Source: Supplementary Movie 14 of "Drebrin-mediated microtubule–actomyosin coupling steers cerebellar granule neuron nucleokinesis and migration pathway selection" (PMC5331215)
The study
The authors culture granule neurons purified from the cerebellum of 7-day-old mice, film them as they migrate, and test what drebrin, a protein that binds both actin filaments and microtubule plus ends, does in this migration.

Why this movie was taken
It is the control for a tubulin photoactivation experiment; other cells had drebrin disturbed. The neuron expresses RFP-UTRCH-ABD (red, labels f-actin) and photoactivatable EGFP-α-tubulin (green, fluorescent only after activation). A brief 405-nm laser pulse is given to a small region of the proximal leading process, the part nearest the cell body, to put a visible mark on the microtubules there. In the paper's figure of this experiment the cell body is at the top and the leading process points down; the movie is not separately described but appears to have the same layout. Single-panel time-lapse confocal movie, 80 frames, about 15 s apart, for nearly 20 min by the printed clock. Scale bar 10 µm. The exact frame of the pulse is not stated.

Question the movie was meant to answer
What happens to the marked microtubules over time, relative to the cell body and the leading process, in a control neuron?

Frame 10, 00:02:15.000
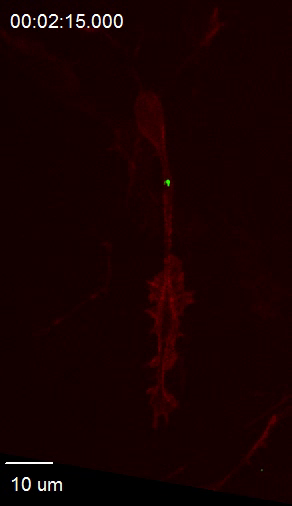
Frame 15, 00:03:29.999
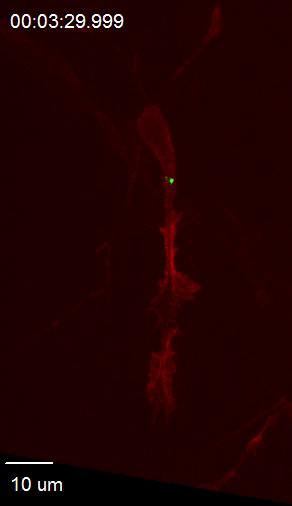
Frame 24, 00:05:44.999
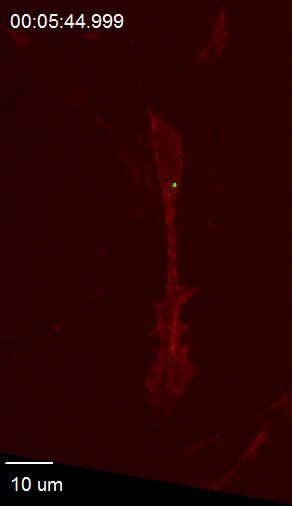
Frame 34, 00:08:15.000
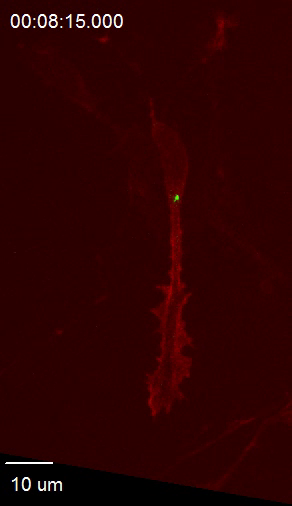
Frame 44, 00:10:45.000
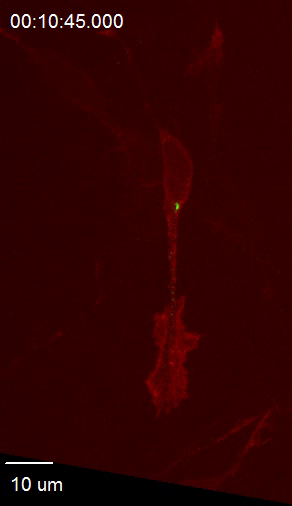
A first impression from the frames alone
The marked microtubules start moving only once the front of the cell body has enclosed them. The frames show the mark nearly fixed in the leading process while the cell body approaches. After about 5:00 the mark lies inside the front taper and begins to move forward, and for the rest of the movie it stays at or near the neck. Inference: microtubules farther out may be stationary track, while those near the nucleus belong to a mobile assembly (perinuclear cage, centrosome region or neck cortex), so the polymer changes behaviour when the cell body reaches it. This differs from saying that proximal microtubules always move forward, and from linking the switch to the tail stall at the same time. The movie cannot separate position from time.

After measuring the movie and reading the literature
Marked microtubules move after cell body reaches them
In one migrating mouse neuron, a glowing patch of microtubules stayed still for about three and a half minutes while the cell body closed in, then crept forward, but the same minute also brought a wave of actin and the end of the cell body's surge, so the trigger cannot be singled out.

What cannot be tested comes first. Only one control photoactivation movie exists, with one mark, and no nucleus or centrosome label. So the timing below is seen in 1 of 1 control cell, and every statement about cause is inference.

A granule neuron moves by surges of its cell body along a leading process filled with microtubules. Here a small patch was lit ahead of the cell body. It held its place along the axis to within about 3 pixels from frame 6 to about 19, then moved forward at about 1 um/min. The change falls at frame 19.5 (18.5-21), a broken line leaves a tenth of the error of a straight one, and the date is the same under five tracking rules. Meanwhile the cell front closed from 9.6 to 0.7 um behind the patch, and the outline there widened, half-way by frame 16. The first reader's timing is right, although how far the patch was 'enclosed' depends on the contour chosen.

Three things happened together. The fastest surge (rear 2.55 um/min) ended. A band of F-actin swept back along the process and reached the patch at frame 17. And the cell front arrived. Position alone is disfavoured: late on the patch ran ahead of a stationary front to 5.6 um, at 1.2 um/min, though it was immobile at 5.8 um early; its surroundings were then as narrow as before enclosure. Cell-body rounding blurs this comparison.

The likeliest reading is the known two-stroke cycle: the cell body catches up with a waiting array, which then advances. Movie 10's centrosome waits in 3 of 3 catch-up episodes, in coarse data. Against it, the patch kept moving through the second surge, so alternation holds in 1 of 2 soma strokes, and actin level does not predict later speed. In the EB3M cell the patch moved from the start without being reached, so enclosure is not needed for movement there, but that movement was rearward and the cell was disturbed.

The paper gives net advance and mean speed, and likens the mark to the centrosome. Figure 6c shows this cell level at 1:14 and 4:00, then advancing, without comment; by Figure 6b it is near the extreme of 15 cells. The nearest paper opened found cell bodies compressing against forward-moving microtubules in GnRH neurons. What remains new is one dated still-to-moving switch of one patch. The stationary track versus mobile cage idea is not established.

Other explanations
(1) The first reader's: enclosure recruits the patch into a mobile perinuclear or neck assembly (about 15%). Seen once in 1 cell. For: width half-rise at frame 16, front within 0.7 um at f20, onset 19.5; the mark then stays within about 0-3 um of the front until frame 71, through the second soma stroke. Against: it lagged width half-rise by about 50 s; at frames 74-80 it is 3.7-5.6 um ahead of the front and 9.1-10.7 um from the soma centre yet moves 1.2 um/min, while at 5.8 and 10.8 um at frame 14 it was immobile, and late width at the mark equals the early width. Soma rounding blurs this comparison. Current position alone does not set its state; only a one-way capture survives. (2) F-actin arrival (about 15%). For: an F-actin-bright band sweeps rearward, half-rise at y270-290 in frames 10-11, y245-265 in 11, y220-235 in 13 (15 without normalisation), y186-196 in 17, roughly 10 um/min; actin/soma ratio just ahead of the mark goes from 0.75-0.99 (frames 4-14) to 1.8-2.2 (18-22). Onset follows by 2-3 frames. Against: afterwards actin does not predict mark speed (r=-0.06), and the ratio is high (2.39, frame 69) during the 66-72 pause; display gain changes and cytoplasm piling up cannot be excluded. (3) Advance of the whole process (about 5%): tip speeds -0.64, 0.57, -0.73, 0.69, 0.57, 0.63 um/min against mark -0.04, 1.01, 0.85, 0.74, 0.19, 1.21; agreement in some windows (20-36, 50-66), not in 36-50. (4) Recovery from the 405-nm pulse, or elapsed time (about 8%): untestable with one pulse. (5) Drift, gain or tracking artefact (about 2%).

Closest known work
Nearest opened: PMC4245908, GnRH neurons, TubulinTracker. Same: the soma often advances faster than leading-process microtubules and compresses against bundles next to the nucleus, while microtubules also translocate forward, drawn by cortical actin flow. Differs: other neuron, bulk label, and microtubule speed rises with soma speed (r=0.68), whereas here the patch was still during the fastest soma stroke. Left as new: one locally marked patch in one granule neuron with a dated still-to-moving switch. PMC5331215 (source, opened): net forward movement and centrosome likeness; no switch. PMC4289176 (opened in passages): Golgi and primary cilium move in two strokes with leading-process actomyosin in the same neurons; no microtubule marks. PMC7490296 (review, opened in passages): cites Rao 2016 for forward microtubule movement in the proximal leading process and Tsai 2007 for dynein sliding; neither original was read (the id tried for Rao 2016 was unavailable), so either could hold a closer match.

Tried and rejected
Simple position threshold: counter-evidence from the same-distance comparison (frame 14 vs 74-80) and the late width. Tracking-threshold artefact: rejected (break 19.5 in all five versions). Actin level as a running predictor of speed: no correlation. Strict alternation of soma and mark: fails in the second soma stroke. Stage drift: unlikely from independent motions; background registration too noisy to use. Local flow from the red kymograph: too noisy. Green haze in the process after frame 40: diffuse, no second mark. First soma segmentation jumped between frames and was replaced. Missing and not runnable: more control photoactivation movies, multiple marks, nucleus/centrosome labels.

